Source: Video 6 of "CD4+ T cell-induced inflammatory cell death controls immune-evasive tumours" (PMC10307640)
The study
The authors transfer tumour-antigen-specific T cells into mice bearing melanomas, as part of a treatment with cyclophosphamide, an adenoviral vaccine and innate immune stimulation, and use intravital two-photon microscopy to follow the T cells in the tumour tissue of living, anaesthetised mice.

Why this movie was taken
It tests the role of MHC-II, the molecule that presents antigen to CD4+ T cells. Host mice carry CD11c-Venus, which marks CD11c+ immune cells (orange). HCmel12 melanoma cells express tagBFP (blue). Transferred TRP-1 CD4+ T cells express eGFP (green) and are imaged 5 days after transfer. Left panel: isotype control antibody; right panel: anti-MHC-II blocking antibody, each given intravenously directly before imaging. Thin green lines are T cell tracks for the whole recording, drawn in every frame. The clock shows minutes:seconds, from 00:00 to 28:30; 20 frames, which works out to about 90 s apart. Scale bar 20 µm.

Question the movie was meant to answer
How do CD4+ T cells move and contact CD11c-Venus cells in the tumour, with and without MHC-II blockade?

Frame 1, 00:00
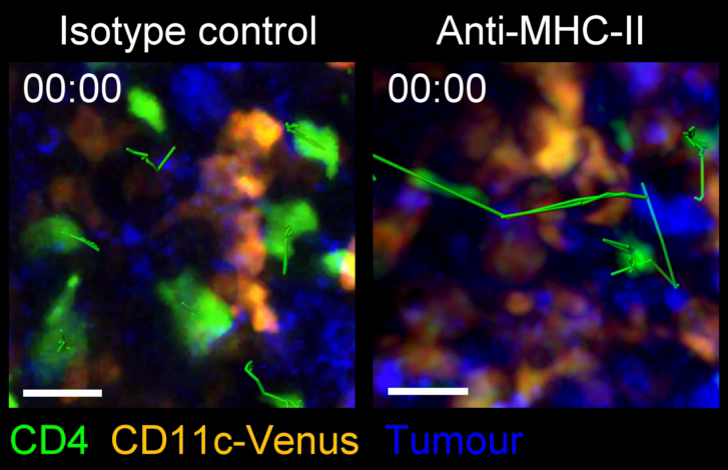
Effector CD4+ T cells are patrolling a melanoma that is heavily infiltrated by antigen-presenting cells. A TRP-1 T cell reads its melanocyte antigen only as a peptide held on MHC-II. Host CD11c+ cells, a population that includes dendritic cells and probably monocyte-derived cells and macrophages, can take up tumour material and display it this way. In other tissues, receptor engagement raises T cell calcium, slows crawling and stabilises contacts, while T cells without that signal keep searching. The antibody masks MHC-II acutely, so it tests whether ongoing recognition holds these T cells in place five days after transfer.

In the control, about eight eGFP+ T cells are in view, most of them 12–21 µm long and consistent with activated blasts. Three lie against or within about 3 µm of a chain of CD11c-Venus cells, and a smaller one touches another CD11c-Venus cell at the field edge. Under blockade, CD11c-Venus cells are just as plentiful, so partners are available, but only four T cells are in view: one about 22 µm long and stretched as if crawling, one compact beside tumour cells, and two fainter ones, each near CD11c-Venus cells. The whole-recording tracks preview short, confined paths in the control, against long paths and several local ones under blockade. A single frame shows proximity, not signalling or contact duration.

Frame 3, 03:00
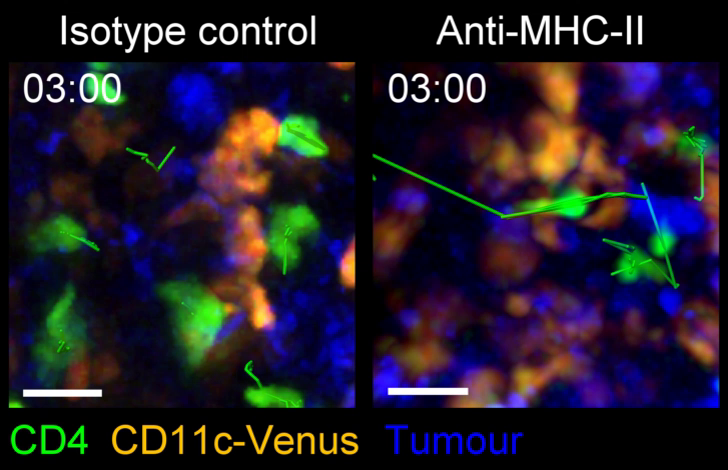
Under MHC-II blockade, two CD4+ T cells are crawling fast, while most control T cells stay beside the CD11c+ chain. The stretched cell advances roughly 15 µm per 90 s, about 10 µm/min. It shortens as it turns at 01:30, then elongates again as it runs along CD11c-Venus cells. A second cell, faint at first, travels at a similar speed past tumour cells toward the compact T cell. The compact cell stays put, and so does a T cell at the field edge, which comes against a dim CD11c-Venus cell.

In the control, a T cell near the top of the chain closes a gap of about 3 µm, touches the CD11c-Venus cell by 01:30 and is more compact at 03:00, still attached. This fits a receptor-driven stop, although no signalling is reported here. Its neighbours barely shift, and one away from the chain pushes out a bright-tipped process at 01:30 and partly withdraws it by 03:00. Control cells can also leave quickly: the small T cell on the edge CD11c-Venus cell is gone by 01:30, and another moves to the upper field edge. Masked peptide–MHC-II probably removes a stop cue, but two stationary cells under blockade suggest other restraints too.

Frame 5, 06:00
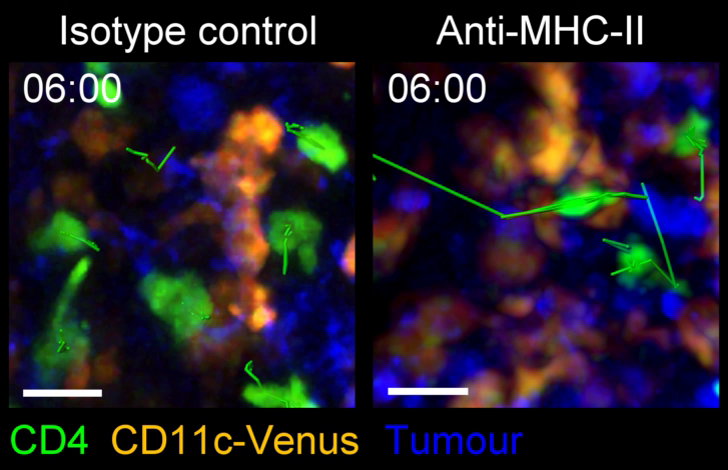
Contact and motility prove more changeable than a simple arrest-versus-patrol split. In the control, the T cell at the top of the chain lets go by 04:30 and drifts away at only about 2 µm/min, so if recognition stopped it, that stop was brief. The large T cell lower down holds its pointed contact with a CD11c-Venus projection until 04:30, then rounds up and pulls back a few micrometres. Another stays against the mid-chain while its rear lobe reshapes, and the T cell away from the chain pushes its process out again, now roughly 15 µm beyond a stationary body. The cytoskeleton is active, then, but produces little displacement, as in cells probing locally while tethered.

Under blockade, the fast cell slows after 03:00 and pauses among CD11c-Venus cells, compact and then spindle-shaped. Adhesion, chemokines, confinement or incomplete blockade could pause it; T cells elsewhere also pause spontaneously without specific antigen [PMC5747518]. The second fast cell reaches a small tumour cell by 04:30 and is still faintly there at 06:00, so it has stopped, probably partly outside the imaged depth. The T cell at the field edge spreads while touching its dim CD11c-Venus neighbour, so contact can also persist here.

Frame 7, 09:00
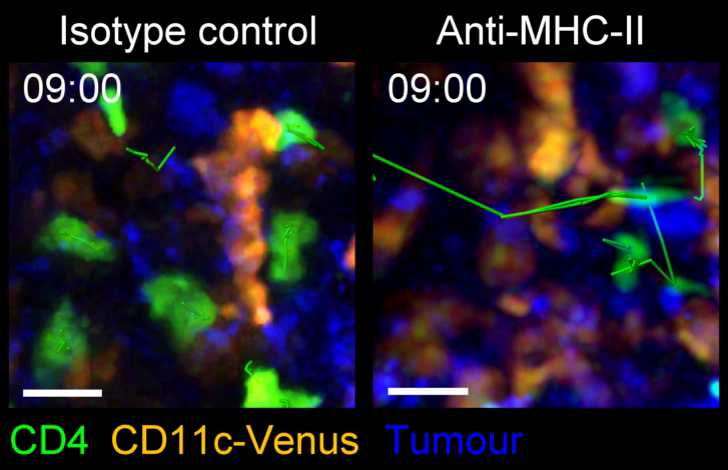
In the control, the T cell that left the top of the chain returns to the same CD11c-Venus cell, touching it again by 07:30 and flattening against it by 09:00. Its earlier touch was therefore the first of at least two contacts. Repeated engagement with one partner fits antigen-guided serial sampling, though local chemokine or tight packing could also bring the cell back. The mid-chain T cell spreads lengthwise beside the chain, and the large lower cell hardly shifts. Away from the chain, the long process is withdrawn over 3 min without the cell body following; after two such extensions it looks like repeated probing rather than the start of migration.

Under blockade, the paused cell edges forward about 5 µm by 07:30, then travels roughly 12 µm in the next 90 s, stretching past the CD11c-Venus cells to a tumour cell. Its stop was temporary, as expected of contacts lacking a strong receptor signal. Its dimming suggests it is also changing depth. The second fast cell comes back into clear view, curved over the small tumour cell where it halted and trailing a thin process, so it too has stopped for at least 4.5 min without MHC-II. The compact cell reshapes in place, and the edge T cell keeps touching its dim CD11c-Venus neighbour.

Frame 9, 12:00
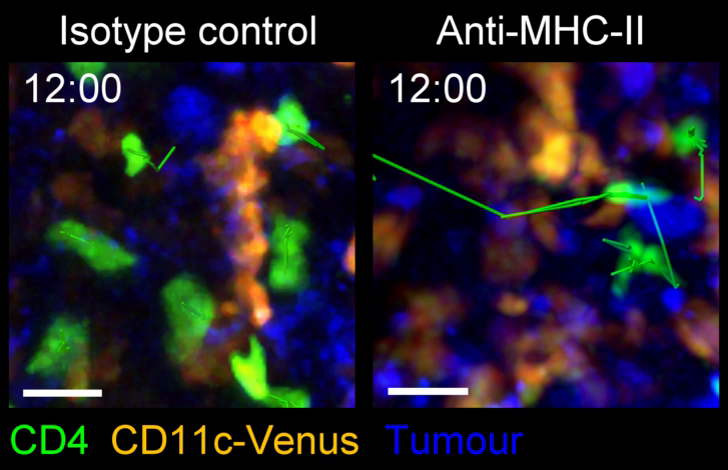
Both T cell populations now mix movement with pausing, so MHC-II binding cannot be a simple on/off brake. In the control, a T cell that had lingered at the upper edge of the field moves inward past a CD11c-Venus cell, covering about 8 µm by 10:30 (roughly 5 µm/min), then slows to under 2 µm/min; it is probably the one that moved there at the start. Another advances from the opposite edge with a forked front, stopping about 3 µm short of the CD11c-Venus chain, probably as competing actin protrusions sample the route. A third, away from the chain, lengthens from about 19 to 24 µm. Meanwhile the returning T cell at the top of the chain stays flattened on its partner, so this second contact has lasted at least 4.5 min, compatible with renewed antigen recognition. The large lower cell stretches alongside dim CD11c-Venus material while its body stays put.

Under blockade, the fast cell stalls beside the tumour cell and shifts back only a few micrometres, so its travel is stop-and-go; adhesion or crowding may hold it. The second fast cell is still on its small tumour cell at 10:30, then moves in to join the compact cell by 12:00, after a stop of about 6 min. The edge T cell spreads against its CD11c-Venus neighbour and keeps touching it.

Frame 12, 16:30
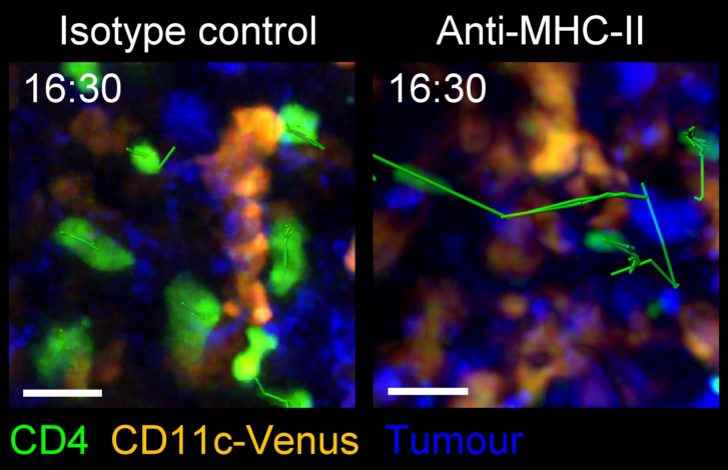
Under MHC-II blockade the fast T cell repolarises and runs back the way it came, so its stall beside the tumour cell was a turning point. It covers about 13, 19 and then 25 µm in successive 90 s steps, reaching roughly 17 µm/min. It elongates, becomes more compact at a bend by 15:00, then elongates again and dims. It passes the CD11c-Venus cells without lingering, as expected if recognition no longer holds it, although path geometry or chemokine could also guide it. The doubled stretch of the long track is thus one cell's outward and return journey. Nearby, the compact pair comes apart: one member extends a thin process by 13:30 and is largely lost from view by 15:00, while the other creeps several micrometres. The edge T cell hardly moves, having touched its CD11c-Venus neighbour for about 10 min by 13:30.

In the control, the forked T cell first draws back, then sends a single process forward by 15:00. By 16:30 this front has broadened into two lobes, one about 2 µm from the CD11c-Venus chain tip and one over tagBFP+ tumour material, with a narrow waist behind them. The cell may be sampling both. Contact at the top of the chain has now lasted about 9 min.

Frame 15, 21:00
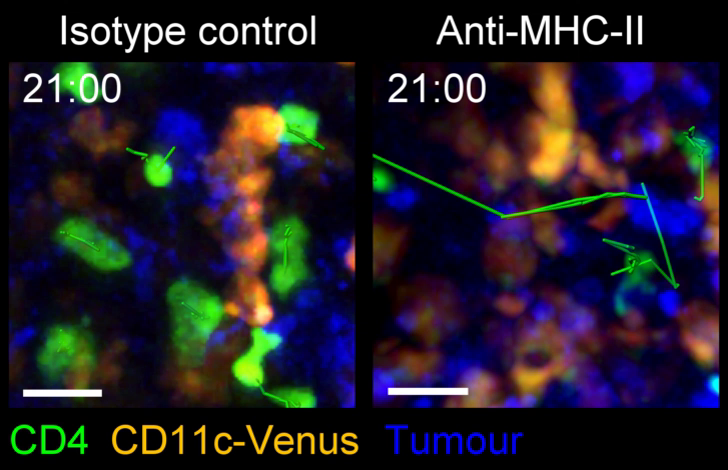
Retention without MHC-II binding now looks like two different behaviours, with some T cells running off and others staying local. In the control, the T cell at the top of the chain keeps its broad contact with the same CD11c-Venus cell, now for about 13.5 min, which is compatible with sustained antigen recognition, though plain adhesion could also hold it. The large lower cell regains contact with a CD11c-Venus projection by 18:00 and keeps it, so a second T cell re-engages beside the chain. The waisted cell keeps one lobe at or just short of the chain tip and the other over tumour material, polarised without advancing. A small round T cell away from the chain drifts only about 4 µm in 4.5 min, so slow movement is not limited to cells touching CD11c+ partners.

Under blockade, the fast cell has left the field by 18:00. The remaining cell of the former pair reverses, moving back roughly 9 µm in 90 s, then stays near its earlier position, so it wanders locally. A dim eGFP+ patch sits by the small tumour cell at 16:30 and 18:00, and a faint arc curves below the T cell from 19:30; another T cell at the edge of focus is likely, though a bent process remains possible. The edge T cell stays local. A T cell also appears where the fast cell left, but its identity is uncertain.

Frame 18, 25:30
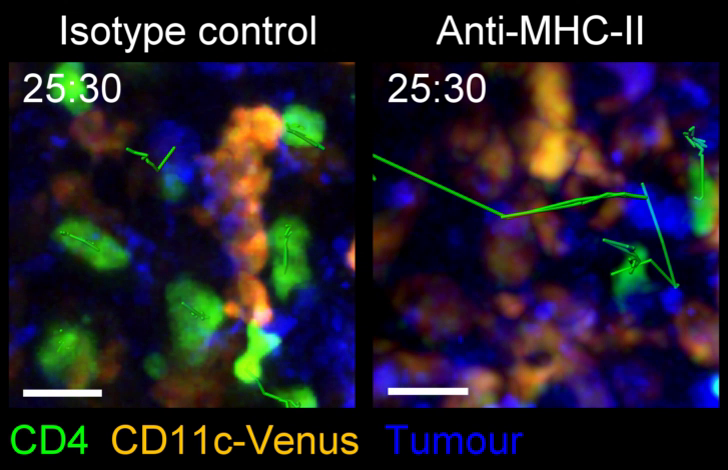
The long-lived T cell–CD11c+ contacts persist in the control while other T cells pass them quickly, so stopping is selective. The T cell at the top of the chain keeps its partner for about 18 min, and the lower cells remain against or close to CD11c-Venus material, compatible with continued peptide–MHC-II recognition. At 22:30, small round eGFP+ cells about 7 µm wide appear around the chain and are gone 90 s later. They may be less activated cells, cells carried past in a vessel, or one fast cell caught at several depths. The small round cell away from the chain reaches a tumour cell by 24:00 and is then lost, or dims and backs away. An elongated T cell also passes the large lower cell. Control motility is therefore greater than the tracks suggest.

Under blockade, the edge T cell, local until now, leans toward a bright CD11c-Venus cell, elongates to about 20 µm and crawls roughly 10 µm from 22:30 to 25:30. It ends lying along that cell, between it and a tumour cell, so it has changed neighbours and a new CD11c+ contact can form without accessible MHC-II. The dim arc merges into a compact body, favouring one cell gathering in a bent process, though refocusing or two cells merging could look similar.

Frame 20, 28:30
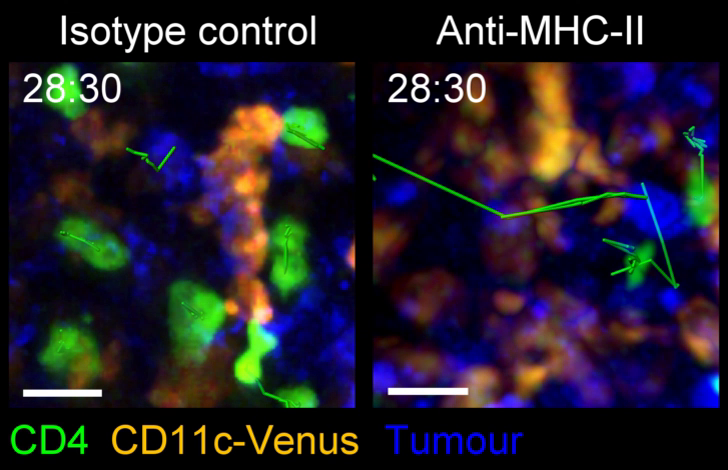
The CD4+ T cells end the recording with the contrast in retention intact but incomplete. In the control, the T cell at the top of the chain is still pressed against its CD11c-Venus partner after about 21 min, and the waisted cell keeps one front lobe at or close to the chain tip and the other over tumour material. The large lower cell draws in its trailing side and becomes more compact against a CD11c-Venus projection, so it remodels without leaving. The dim cell near the tumour cell is gone by 27:00, so some T cells still come and go.

Under blockade, the recently crawling T cell halts between a bright CD11c-Venus cell and a tumour cell. It broadens and pushes a lobe toward the tumour cell by 27:00, then withdraws the lobe by 28:30, probably a brief probe, while it stays against the CD11c-Venus cell, now for at least 6 min. The other cell retracts its lower processes and narrows into a spindle, shifting only a few micrometres. Recognition through MHC-II therefore probably prolongs selected contacts, while adhesion or crowding can restrain T cells without it. One field per condition, with few cells, cannot establish the size of that effect.

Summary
Effector TRP-1 CD4+ T cells recognise melanocyte peptide on MHC-II, which host CD11c+ cells can display in the tumour; antigen recognition can slow crawling and prolong contact. In the control, most T cells stay beside or near a CD11c-Venus chain while reshaping. One touches the chain's top by 01:30, lets go by 04:30, returns by 07:30 and is still attached at 28:30, about 21 min later. A large cell lower down pulls back after 04:30 and regains a CD11c-Venus projection by 18:00. Another advances from the field edge by 12:00, then from about 16:30 holds one front lobe at or near the chain tip and one over tumour material. A further cell twice extends and withdraws a process without moving its body (01:30 and 06:00).

Under blockade, one T cell crawls at about 10 µm/min, pauses among CD11c-Venus cells around 06:00, stalls beside a tumour cell at 12:00, then runs back at up to 17 µm/min and leaves by 18:00. A second runs in equally fast, stops on a tumour cell for about 6 min, then joins a compact cell by 12:00. An edge cell touches a dim CD11c-Venus cell for about 10 min (03:00–13:30), then after 22:30 crawls onto another. MHC-II recognition probably stabilises selected contacts, with adhesion or crowding adding restraint.

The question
The movie answers partly. With MHC-II available, CD4+ T cells mostly move little and can keep one CD11c-Venus partner for many minutes, as the top-of-chain cell shows at 12:00, 21:00 and 28:30. With MHC-II blocked, one T cell passes CD11c-Venus cells with only a temporary stop (00:00, 06:00, 12:00 and the return run to 16:30), so its contacts look shorter and its travel longer. But blockade does not abolish contact: the edge cell stays against CD11c-Venus cells for about 10 and then at least 6 min, and some control cells come and go. Two other results point the same way as the fast cell. In the study's companion movie, T cells stay by CD11c-Venus cells in Trp1-expressing tumours but travel in a Trp1-KO tumour, and in mouse pancreas anti-MHC-II reduced CD4+ effector arrest [PMC5778106]. One field per condition, few T cells, no pre-antibody baseline and no signalling reporter leave effect size and mechanism open. Speeds sampled every 90 s are minimum values.

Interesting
First, a control T cell leaves and re-engages the same CD11c-Venus cell. Some partners may be preferred, through more antigen or local chemokine. The return is clear; its cause is uncertain. A calcium reporter in T cells would test whether each contact signals; antigen-deficient tumours are an essential control, since T cell pauses can coincide with calcium signals without specific antigen [PMC5747518].

Second, the fast blocked T cell retraces nearly its outward path. It may follow matrix fibres, a vessel or a gap between cells. I am fairly sure of the retracing, though it is one cell. Second-harmonic collagen imaging and a vessel dye would show whether paths coincide with structures.

Third, some T cells stay put without visible CD11c-Venus contact, or touch CD11c-Venus cells despite blockade. MHC-II+ partners lacking Venus could hold control cells; integrins, confinement or incomplete blockade could hold blocked ones. Confidence is low, since contacts above or below the plane may be missed and apparent ones may be overlap in depth. Deeper stacks, MHC-II staining and acute integrin blockade would separate these.

